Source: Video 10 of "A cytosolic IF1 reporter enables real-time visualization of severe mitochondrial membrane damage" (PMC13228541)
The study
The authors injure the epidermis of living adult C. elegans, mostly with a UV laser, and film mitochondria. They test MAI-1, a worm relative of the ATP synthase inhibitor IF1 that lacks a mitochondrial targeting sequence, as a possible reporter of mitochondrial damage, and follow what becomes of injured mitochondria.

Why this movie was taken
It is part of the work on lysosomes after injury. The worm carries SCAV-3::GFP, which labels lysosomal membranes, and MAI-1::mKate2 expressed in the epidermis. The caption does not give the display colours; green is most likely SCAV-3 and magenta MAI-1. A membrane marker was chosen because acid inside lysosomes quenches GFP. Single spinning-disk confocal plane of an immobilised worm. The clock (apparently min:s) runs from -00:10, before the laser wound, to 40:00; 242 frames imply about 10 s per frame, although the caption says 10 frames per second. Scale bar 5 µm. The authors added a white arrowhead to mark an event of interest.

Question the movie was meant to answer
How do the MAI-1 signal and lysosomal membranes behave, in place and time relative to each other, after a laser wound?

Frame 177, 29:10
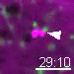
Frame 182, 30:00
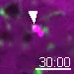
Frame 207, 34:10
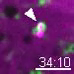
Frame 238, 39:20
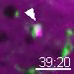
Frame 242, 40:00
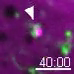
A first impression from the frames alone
Lysosomal wrapping starts at one pole and stops at the waist, like piecemeal removal of one segment. Seen: at 33:00 two SCAV-3 bodies flank the free end of the first lobe. By 34:10 they form a near-ring, and at 35:20-37:40 SCAV-3 covers that lobe but ends at the junction. At 37:40 a narrow, darker seam separates the round wrapped lobe from the bare one. Inference: the waist may be a real boundary (a fission site, a constriction, or the edge of an isolating membrane), so that one damaged segment is taken while its equally MAI-1-loaded neighbour is spared for at least 6 min. The notes treat the lobes as being at different stages but do not identify the waist as the stopping point. Caution: this is one pair in one plane, and the seam is near the resolution limit.

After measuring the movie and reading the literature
Lysosomes cover one of two joined mitochondrial pieces
In one filmed event after a laser wound in worm skin, lysosome membrane covered one of two touching damaged mitochondrial pieces, which then faded while its neighbour stayed bright; the border between them had been there for half an hour and was not seen to be cut by the lysosome.

A laser-damaged mitochondrial target in worm epidermis appears as two bright MAI-1 lobes. The first reader saw lysosomal membrane wrap one lobe, stop at the waist and spare the other, and suggested piecemeal removal at a real boundary. This is one event. The deciding tests (z-stack, membrane and matrix markers, bleaching, mutants) cannot be run on these files.

The precise boundary claim did not hold. The SCAV-3 edge sits 0.2-0.4 um past the midpoint, towards lobe 2, and a second SCAV-3 body lies along one side of lobe 2 from about frame 206. The dark seam at 37:40 is 11-16 grey levels deep; simulated colour compression of a bar with no waist gives up to 11, a true pair 36. The seam should not be read as a membrane.

The asymmetry did hold. SCAV-3 at lobe 1 rises to 190-220 by frames 206-221, while lobe 2's far tip stays at 31-54. From about frame 228 the covered lobe loses MAI-1, reaching 154 at frame 242; lobe 2 stays at 235-253 and cytosol is flat. The paper's split channels agree: a ring at 34-38 min, then a ghost of lobe 1 beside a bright lobe 2 at 40 min.

The waist is real, but covering did not make it. The lobes appeared separately, at 00:50 and about 01:45, 1.4 um apart, and their link filled in afterwards. As covering completes, the waist becomes less distinct, and no separation is seen. The simplest reading is that injury produced two swollen, touching or joined units, cleared one at a time. Whether they share membranes cannot be told from a cytosolic marker in one clipped plane. Why lobe 1 went first is unknown: SCAV-3 had stood beside lobe 2 earlier without covering it, if lobe identity was kept through the pair's rotation.

Elsewhere the evidence is mixed. In Video 9 a detached round fragment meets a lysosome alone. One object in Fig. S5C has SCAV-3 at one end. Video 8 speaks against a general one-end rule: LGG-1 starts as an end patch, then overlies most of the target.

The paper reports envelopment and loss of fragments, and Fig. 8D displays the one-lobe order without describing it. Handling damaged mitochondria as small pieces is known in cultured cells; lysosomes taking part of a mitochondrion is known for inner-membrane vesicles. What is left is the order within one joined pair, a new example of a known kind.

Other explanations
1. Piecemeal removal proper: one continuous mitochondrion, constricted at the waist by lysosome or isolation membrane. For: lobes joined for nearly 40 min; waist clearest around 33:40-34:50, as covering starts; long contact with lobe 2 did not lead to its covering. Against: the waist precedes covering by 30 min, becomes shallower as covering completes, and no separation is seen by 40:00. About 12%.

2. Overlap in projection or tilt: the SCAV-3 cluster lies above or below lobe 1 and the pair tilts. For: single plane, axis shortens about 14%, SCAV-3 edge crosses the midpoint, second SCAV-3 body alongside. Against: green-channel ring and MAI-1 loss only in the covered lobe. About 10%. Whole-field focus loss is unlikely because cytosol and lobe 2 are steady, but lobe 1 leaving the plane is not excluded; lobe 2 dimmed and recovered by itself at frames 39-57.

3. The dark seam at 226-229 is a colour-compression/saturation effect: about 65% for those frames. This is separate from the explanations above; a true waist exists at 204-211 and in Fig. 8D.

4. A lobe-specific signal deciding which lobe goes: no marker imaged; untested. About 3%.

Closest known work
Nearest: PMC13228541 (source, opened), same event; reports envelopment and loss of fragments. Left as new: only that, in this one event, one lobe of a joined pair is covered and fades before the other.

PMC6393429 (opened), nearest outside the source: light-damaged, Parkin-labelled mitochondria in cultured cells form grape-like clusters of already fragmented mitochondria that must disassemble into smaller pieces for efficient engulfment. Same: damaged units handled as small pieces after earlier fragmentation. Differs: cultured cells, Parkin, autophagosomes, disassembly before engulfment; here the units stay in contact.

PMC7616637 (opened): lysosomes engulf herniating inner membrane and spare the rest of the mitochondrion. Same: lysosome takes a part. Differs: inner-membrane vesicles, independent of macroautophagy; here both lobes carry the damage marker and the paper's clearance needs LGG-1 and ATG-3.

PMC7758327 (opened): states that injured segments are separated by fission, then eliminated by autophagy; the passages read describe flux assays, not a lobe-by-lobe event.

PMC6959996, PMC11893173 and PMC7609059: search abstracts only, not opened. PMC5147001 and PMC5626535, recalled from memory, could not be opened and are not used as evidence.

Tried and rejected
- Waist deepened by covering: rejected, width ratio 0.74 to 0.93 and 0.90.
- Seam at 37:40 as a membrane boundary: not separable from colour-compression artefact.
- SCAV-3 edge exactly at the waist: rejected, it sits 0.2-0.4 um beyond the midpoint.
- 'Lysosomes took the lobe they reached first' (in my first draft): withdrawn, SCAV-3 stood beside lobe 2 earlier (supplied frames).
- Repeated frames or splices: none flagged.
- General bleaching or whole-field focus loss: rejected, cytosol and lobe 2 steady; lobe 1 leaving the plane remains open.
- Two-Gaussian lobe fits: unstable where clipped (residual 12-19 grey levels); used only for axis and lobe positions, so the axial distances and lobe samples depend on them.
- Equal MAI-1 loading of the lobes: cannot be judged, both are clipped.

